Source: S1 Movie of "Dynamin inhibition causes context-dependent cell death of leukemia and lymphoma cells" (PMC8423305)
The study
The authors treat human leukemia cell lines, patient bone marrow cells and a mouse lymphoma model with dynamin inhibitors (Dynasore, Dyngo-4a, MitMAB) and measure viability, proliferation, cell cycle and endocytosis.

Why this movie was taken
Its caption lists no inhibitor, so it appears to be the untreated control for a matching movie with 5 µM MitMAB. It shows CCRF-CEM cells, a human T-lymphoblast line grown in suspension, in a chamber slide at 37°C and 5% CO2. Single panel: differential interference contrast (grey) merged with two fluorescence channels. Green is the CellEvent caspase-3/7 probe, reporting active caspase-3/7; red should be DRAQ7, a nuclear dye that enters cells with a permeabilized plasma membrane (the colours are not spelled out in the caption). 10X objective, one image every 10 min, 144 frames; the printed clock runs from 00:00 to 23:50 (hours:minutes). Scale bar 50 µm.

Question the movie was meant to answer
Without inhibitor, do cells become positive for either marker over about a day, how many and when, and how do cell shape, position and number change?

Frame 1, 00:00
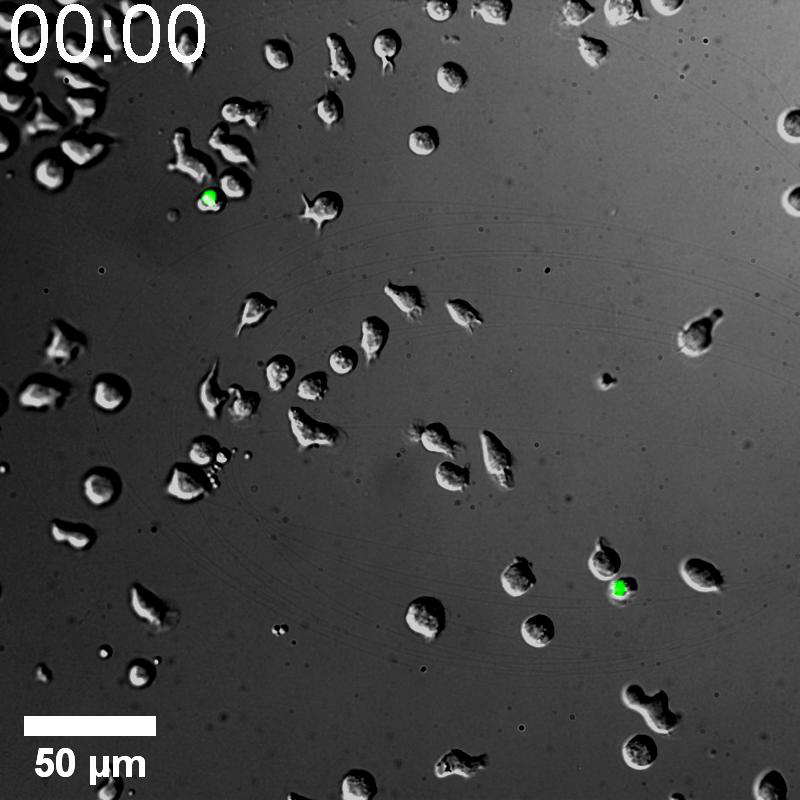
CCRF-CEM cells are leukemic T lymphoblasts that divide without needing firm attachment and, like other lymphocytes, can crawl by pushing out an actin-rich front and pulling in a contractile rear. Their growth depends on division outpacing death. Dynamin, the GTPase that pinches off endocytic vesicles, also helps in the final separation of daughter cells in other cell types, so a dynamin inhibitor could upset both membrane traffic and division. This apparently untreated culture should give the baseline for both division and death.

The two probes split death into steps. Active caspase-3/7 cuts the CellEvent peptide, freeing a dye that lights up on DNA; DRAQ7 reaches DNA only once the plasma membrane fails.

At the start the population looks largely healthy. Of roughly 60 to 70 cells, only two have a caspase signal, and both are smaller than most neighbours, which fits apoptotic shrinkage. I see no clear DRAQ7 signal, so their membranes are probably still intact. These two were dying before filming began. Many others are polarized, with tapered tails, ruffles or thin protrusions, which suggests active crawling; the rest are round. Some waisted cells could be dividing or simply contorted by movement, and one frame cannot separate these.

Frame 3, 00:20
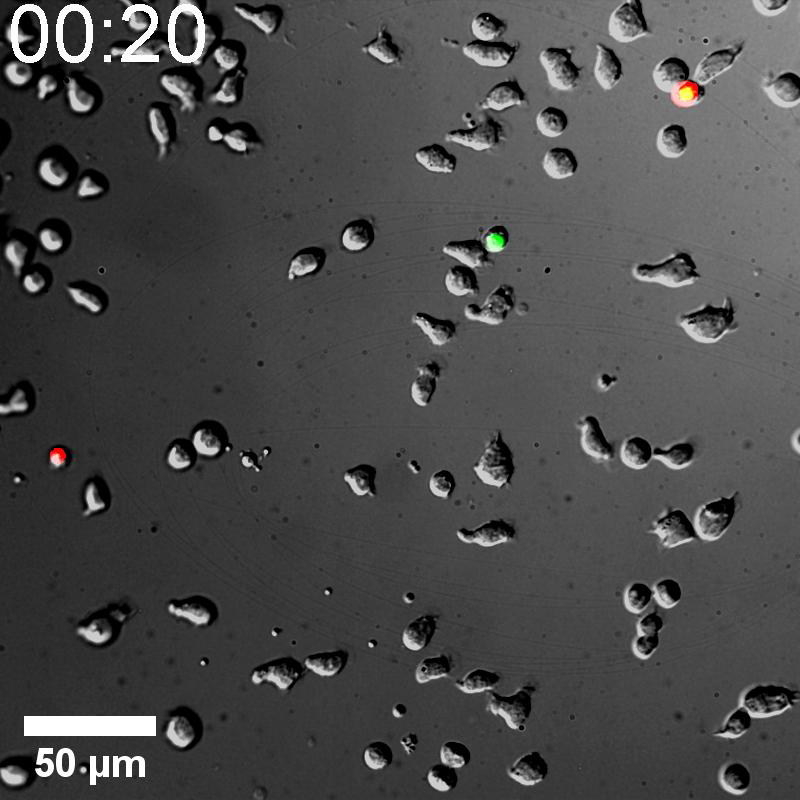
The lymphoblasts keep remodelling their shape, but much of their travel is probably fluid drift. Tailed and ruffled cells change shape and place so much in each 10-minute step that few can be followed with confidence, while debris stuck to the glass stays put. Dying cells shift too: a caspase-positive cell and one positive for both caspase and DRAQ7, present from 00:10, probably each move about 40 to 50 µm in a broadly shared direction by 00:20. Rounded apoptotic cells are unlikely to crawl, so convection carrying loosely attached cells is my guess, and crawling speed cannot be read here.

The double-positive cell has reached late apoptosis, its membrane now leaky. A small DRAQ7-only cell by 00:20 could be necrotic, or an older corpse whose caspase signal is too weak to show at the field margin. These cells may have drifted into view, so their appearance does not show new death. Close pairs of small round cells could be recent daughters, but no division was captured. Only three cells are marked, so most still look viable.

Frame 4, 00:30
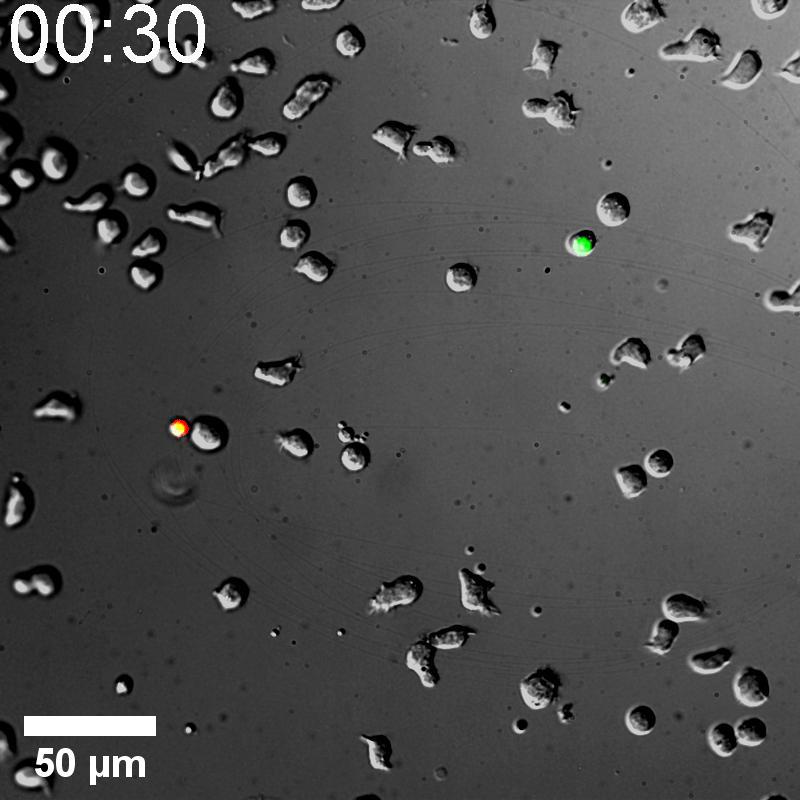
The culture is drifting broadly, so crawling explains only part of the cells' movement. Passive material travels one way: a beaded cluster, probably old apoptotic bodies, shifts about 35 µm with its form kept, and the best-matched caspase-positive cell moves a similar distance the same way, while specks stuck to the glass stay put. Convection carrying loosely attached cells fits best. Tails, ruffles and bent bodies still show active actomyosin in many lymphoblasts.

The same drift would carry the earlier double-positive cell out of view. It would also bring the small DRAQ7-only corpse beside a large round cell, where a small body now carries both signals. If they are the same, its DNA reports caspase activity after all, and the signal shows better away from the field margin, which weakens the necrosis reading. A neighbour going through apoptosis and membrane rupture within 10 minutes seems less likely. Clear markers remain few, and I see no certain new death or division.

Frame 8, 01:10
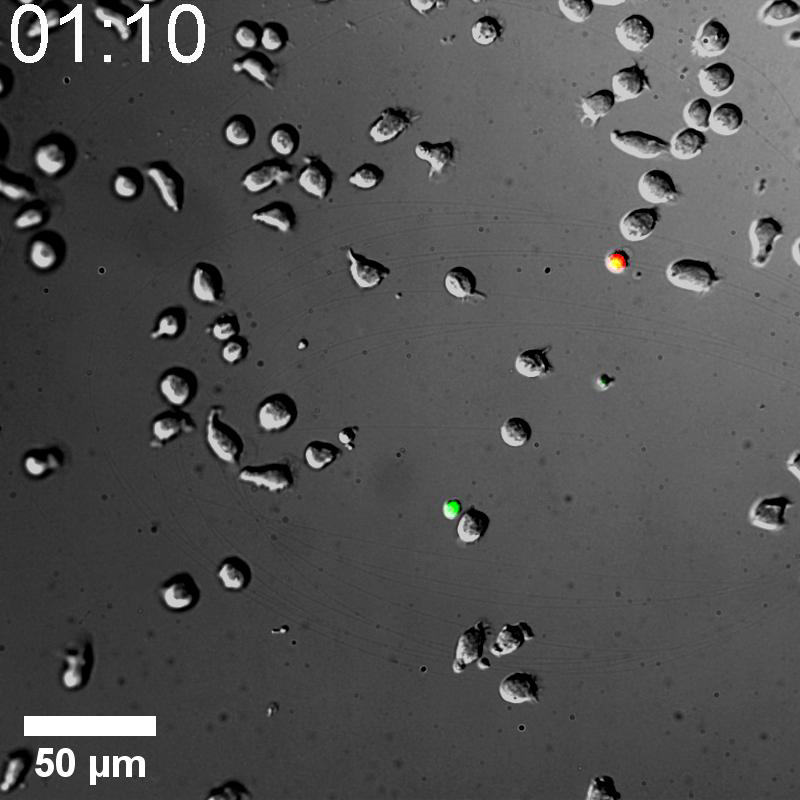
Living and dead cells both vary in how firmly they hold the surface. A round lymphoblast in mid-field keeps its place for all 40 minutes and ends with a tail-like protrusion, and the large round cell that touched the double-positive corpse stays put until at least 01:00, while the corpse travels about 180 µm in one direction. Dead material can anchor too: the beaded cluster of probable apoptotic bodies has stopped and holds its place, and a small fragment present since 00:00 has not moved. Other living cells change place and shape, by drift, crawling or both.

That fixed fragment gains caspase signal at 00:50 to 01:00 without moving, so cleavage of the probe becomes detectable in view, though in a remnant rather than a whole cell.

A caspase-positive, DRAQ7-negative cell seen from 00:40 drifts, then stops by 01:00, perhaps snagged. Its membrane excludes DRAQ7 for at least 30 minutes after caspase activity is visible, as expected early in apoptosis. It may have drifted in, or be a small unmarked body nearby at 00:30, so its activation time is unknown. The earlier caspase-positive cell probably drifted out. Marked cells remain few, and I see no certain division.

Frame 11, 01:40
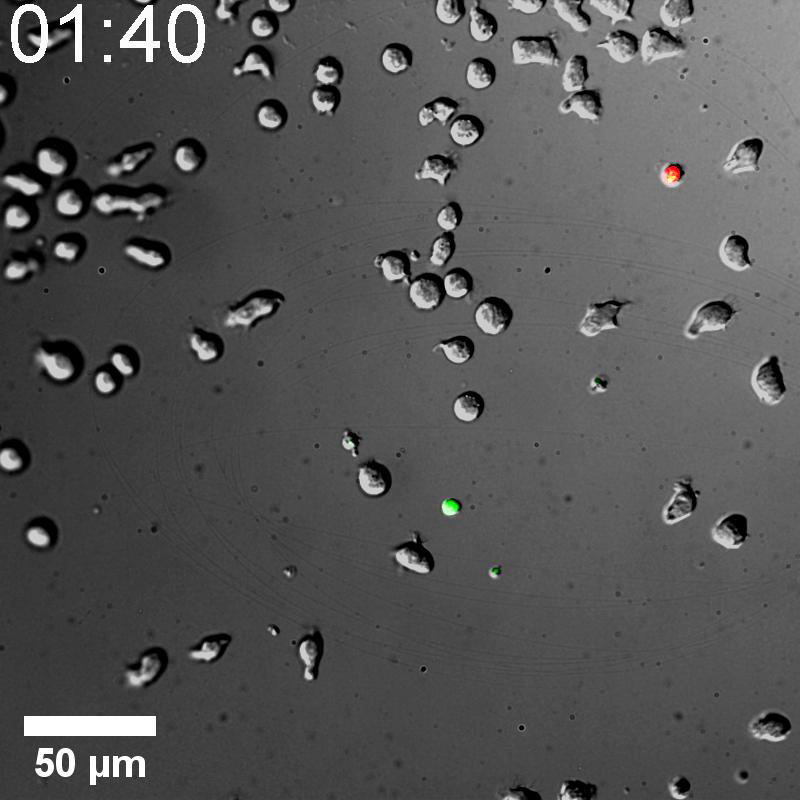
Cells already dying remain in apoptosis, while no full-sized lymphoblast visibly switches on caspase-3/7. The bright caspase-positive cell still excludes DRAQ7 an hour after it was first seen, so its membrane outlasts caspase activation by at least that long. The double-positive corpse, tracked by its isolation, keeps a steady DRAQ7 signal, but its caspase signal falls by about half by 01:30 and further by 01:40 as it drifts outward. It had also shown little caspase signal at the opposite margin and most in mid-field, so weaker detection toward the edges explains the change better than loss of cleaved probe. A DRAQ7-only body near a margin may therefore still be an apoptotic corpse. The small, dim caspase-positive bodies are probably apoptotic fragments rather than newly dying cells.

The caspase-positive cell stays put while the living cell touching it has left by 01:20. The anchored mid-field lymphoblast also appears to keep its place, loses its tail and gains neighbours, whereas most others move and reshape. Two small round cells travel together from 01:30 to 01:40, perhaps as recent daughters, but no division is visible.

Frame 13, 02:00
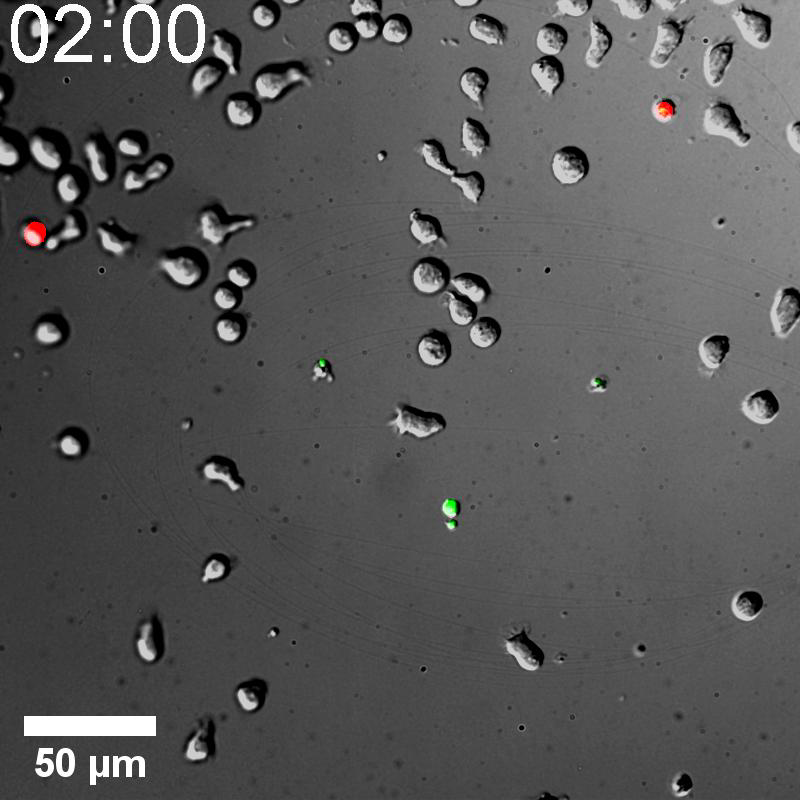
The apoptotic remains show new caspase signal, while no full-sized lymphoblast in view visibly begins to die. The beaded cluster, unmarked and stationary from 00:30 to 01:30, is clearly caspase-positive at 01:50 before it moves off by 02:00. The signal appears without a change of place, so cleaved probe is probably accumulating in these apoptotic bodies.

The additional strongly DRAQ7-positive cell emerges at the field edge at 01:50 and then moves inward, so its membrane probably failed before it arrived. It could be necrotic or a late apoptotic corpse; its lack of clear caspase signal decides little, because caspase detection looks poor near the margins. The double-positive corpse likewise shows almost only DRAQ7 as it nears the opposite margin.

The bright caspase-positive cell still excludes DRAQ7 after 80 minutes. The small caspase-positive body now touching it was separate and approached from outside, so it did not bud from that cell.

Loose bodies and many living cells share a broadly one-way drift, while a few stay put. Even a round, unpolarized lymphoblast appears to travel about 60 µm, so drift probably dominates its movement. The two small round cells stay together and are joined by a third. This fits daughters or simple adhesion, and I see no certain division.

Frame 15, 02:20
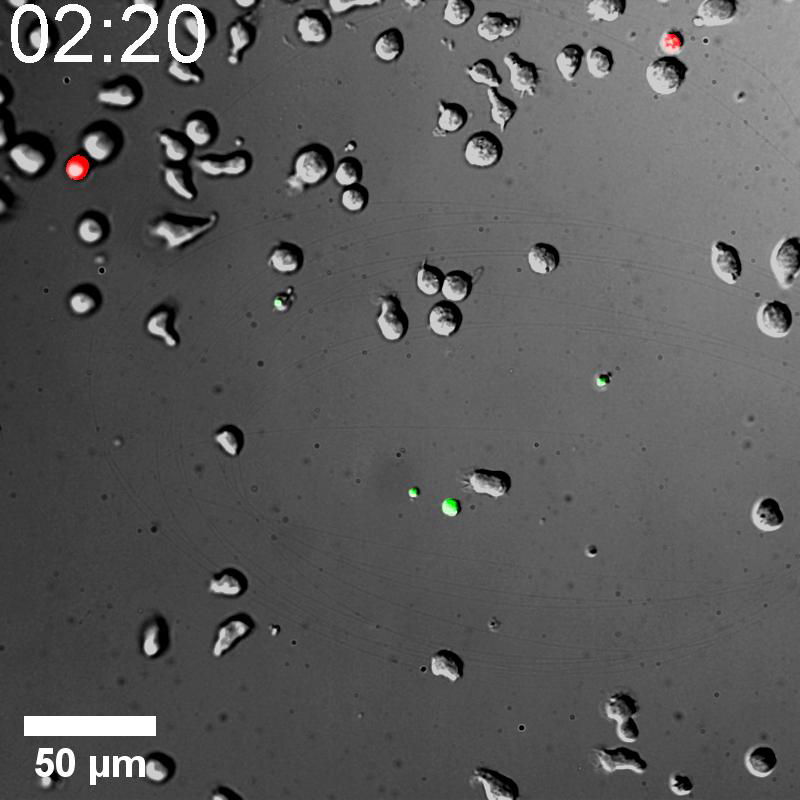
No lymphoblast switches on caspase-3/7 or becomes DRAQ7-positive here: all six marked cells or fragments were already marked at 02:00. The bright caspase-positive cell still keeps DRAQ7 out 100 minutes after it was first seen. The smaller caspase-positive body moves about 15 µm away from it, so their contact was only temporary.

Transport still looks mixed. The two small round cells travel nearly 60 µm with a larger neighbour, keeping their formation, which suggests drift plus adhesion. The third small cell falls behind, so it was only a passing companion. One lymphoblast with a spiky rear appears to pass the stationary caspase-positive cell by 02:10 and then turn back by 02:20. If it is the same cell, such a turn fits active crawling better than steady flow.

Two elongated cells joined at a narrow waist stay linked to 02:10 and probably remain in contact at 02:20, now beside a third cell. They could be daughters awaiting abscission or migrating cells touching by their tails; I saw no mitotic rounding or furrow to decide.

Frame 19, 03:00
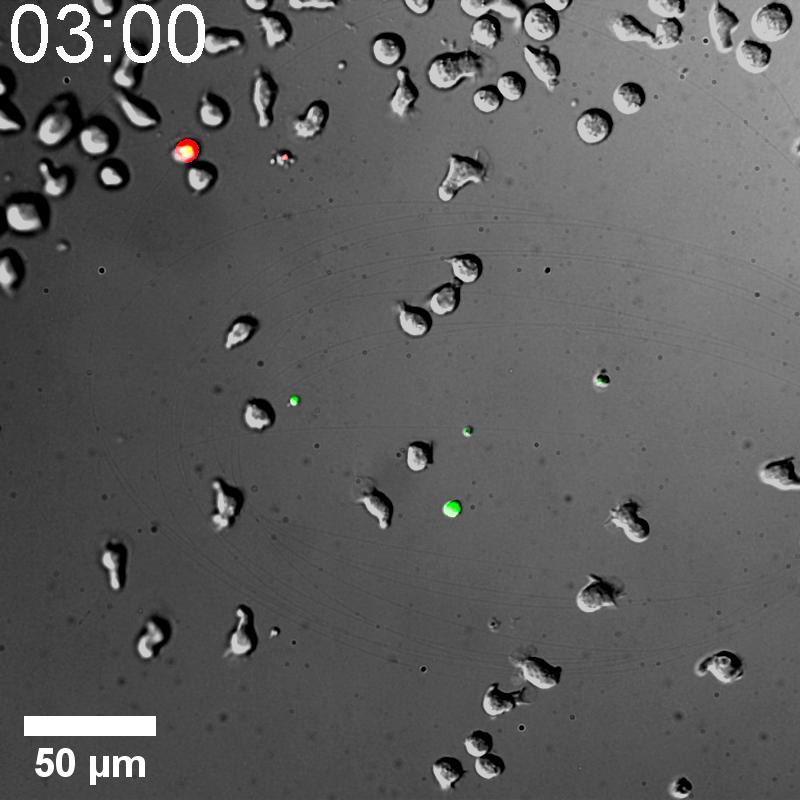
The apoptotic remains lose their membranes while full-sized lymphoblasts stay unmarked. A beaded cluster of probable apoptotic bodies has only caspase signal through 02:40, then gains DRAQ7 at 02:50 and more by 03:00. Its membrane therefore probably failed about an hour after its caspase signal appeared, as expected in secondary necrosis without phagocytes to clear it. Its caspase signal fades as it moves toward the field margin, where detection is weaker, so that loss need not be biological.

A small unmarked body drifts along a consistent path and gains caspase signal by 02:50. It is probably a fragment or shrunken remnant crossing the detection threshold, though a focus change could contribute. The large DRAQ7-positive corpse near other lymphoblasts shows caspase signal at its centre by 03:00, as it moves in from the margin. This weakens my necrosis option: the signal was probably there before but too weak to see. The bright caspase-positive cell still excludes DRAQ7 after 140 minutes.

Living cells keep bending, ruffling and moving. The two small round cells remain paired, and I see no certain division.

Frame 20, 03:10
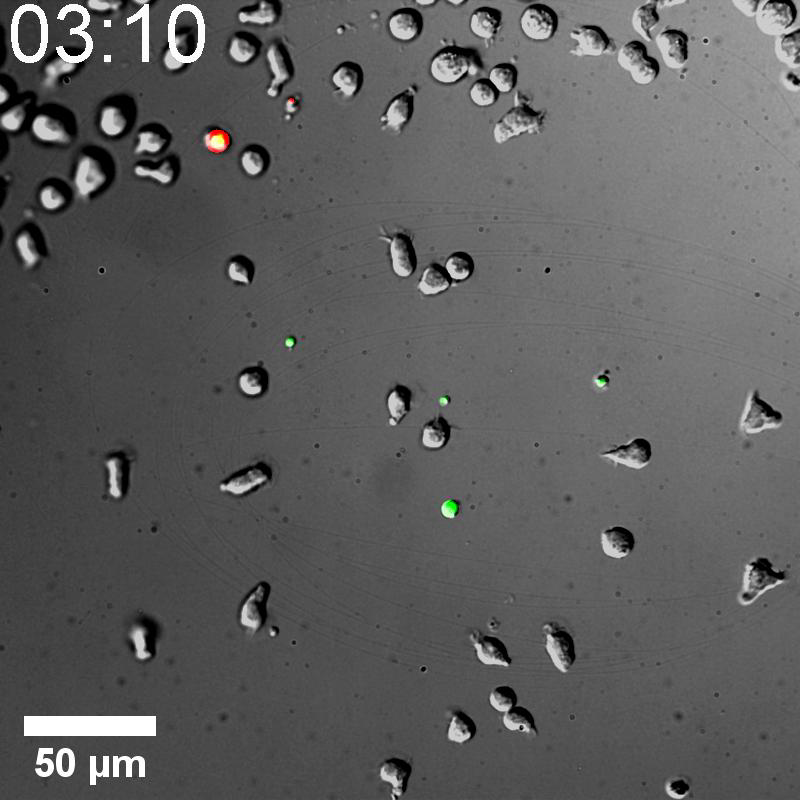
No lymphoblast visibly switches on caspase-3/7 or becomes permeable to DRAQ7 over this interval; the same six marked cells and fragments remain. The bright caspase-positive cell hardly moves and still excludes DRAQ7 after 150 minutes, so its early apoptotic state is long-lasting. The beaded apoptotic remains stay mainly DRAQ7-positive, which supports lasting membrane failure there. The large corpse keeps a caspase signal at its centre inside the DRAQ7 signal, further favouring late apoptosis over necrosis without caspase activity.

My "one-way drift" was too simple: the beaded remains and a small caspase-positive body each travel about 20 µm in similar directions, but the large corpse moves about 12 µm at a steep angle to them. Curving flow or pushing by living neighbours could explain this.

Living cells keep remodelling, probably through actomyosin: spread, tailed and rounded forms coexist. Two small round cells near the large round cell remain paired and nearly still, but I see no certain division.

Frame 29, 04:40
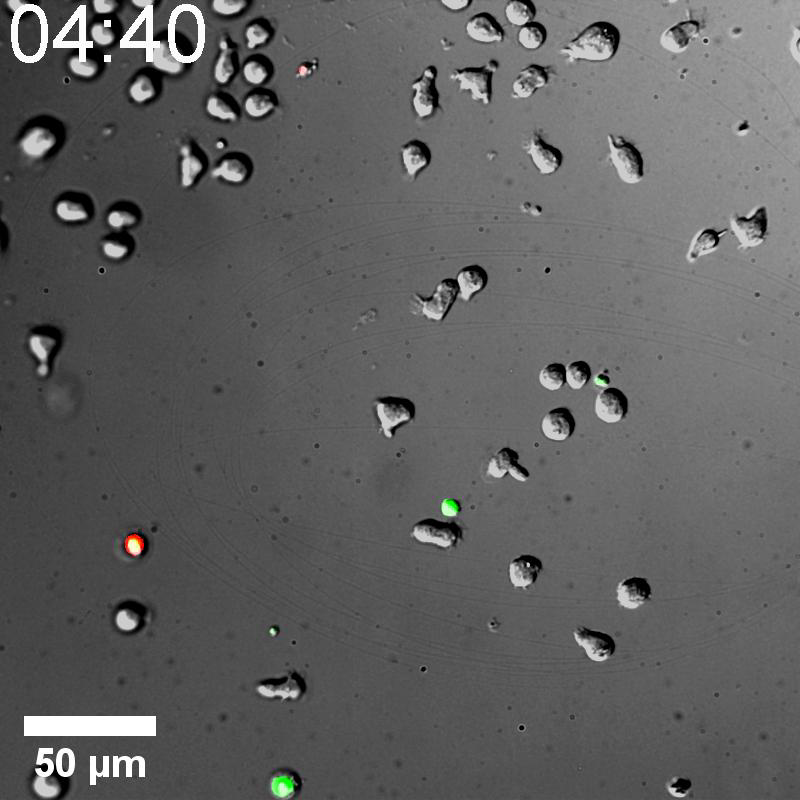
Death reaches this field by import. A round, full-sized cell with caspase-3/7 signal but no DRAQ7 appears at the field edge at 04:40. The unmarked cell that crossed the same spot at 04:20 is a different cell: it can be followed inward and lies about 35 µm ahead, still unmarked, at 04:40. The caspase-positive cell therefore entered already dying, and its activation was not filmed.

Known corpses also turn over: the large double-positive corpse leaves after 04:20, while another, already carrying both signals, enters by 04:00 and moves about 90 µm in 40 minutes. A round, unmarked cell travels a similar way just behind it, as shared drift would produce.

The bright caspase-positive cell still excludes DRAQ7 after four hours. One drifting caspase-positive fragment loses its signal by 04:30 without gaining DRAQ7, although its body is still visible. It is near the field margin, where caspase signal reads weakly, so focus or detection is a likelier cause than loss of cleaved probe.

A pair of round cells stays together over roughly 125 µm, probably as adherent cells or daughters; I see no certain division.

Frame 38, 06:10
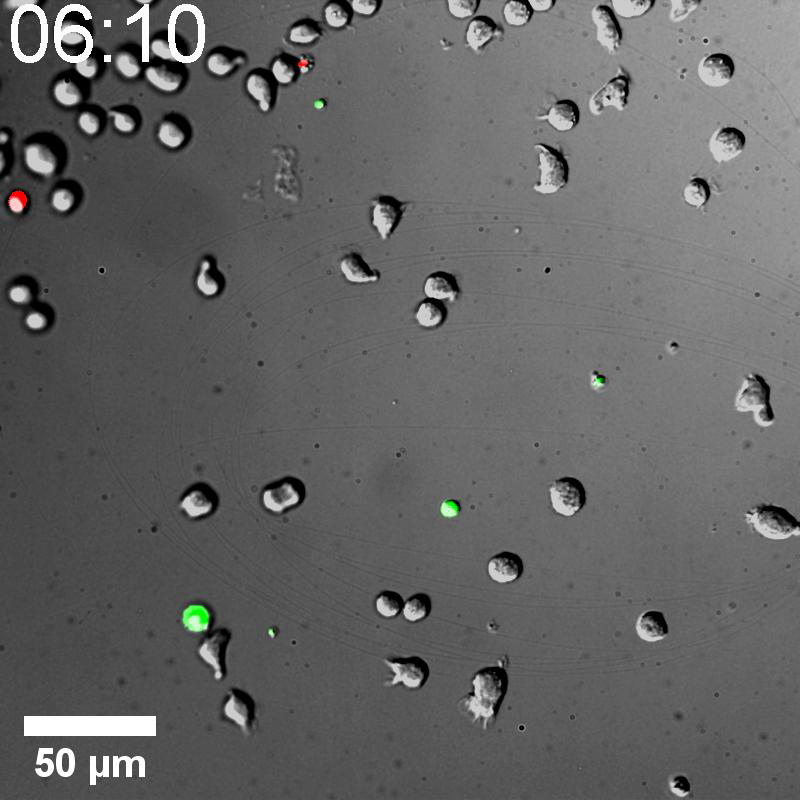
Lymphoblasts are dividing in view, with three divisions under way within half an hour. A large round cell entering from the lower edge becomes broad and waisted at 05:40 and is two equal, touching cells by 05:50; the waist is the cleavage furrow, closing within one 10-minute step. A second large round cell drifts steadily along the field margin, round from 05:00 to 06:00, and at 06:10 two smaller, equal cells lie where its path leads. A third, round and about 16 µm across until 06:00, is elongated with a waist at 06:10 and is probably in cytokinesis. Mitotic rounding before each change fits; shared drift carries all three.

The full-sized caspase-positive cell travels about 70 µm inward, then stops by about 05:30. Its caspase signal now fills the cell, yet DRAQ7 is excluded for at least 90 minutes, so it is still in early apoptosis. The older caspase-positive cell keeps DRAQ7 out after 5.5 hours. A caspase-positive fragment is visible again from 04:50 and anchors near the upper margin by 05:20, so its earlier dimming was temporary.

The unmarked round cell overtakes the double-positive corpse by 05:20, so crawling or uneven flow must add to drift. No full-sized cell visibly becomes marked.

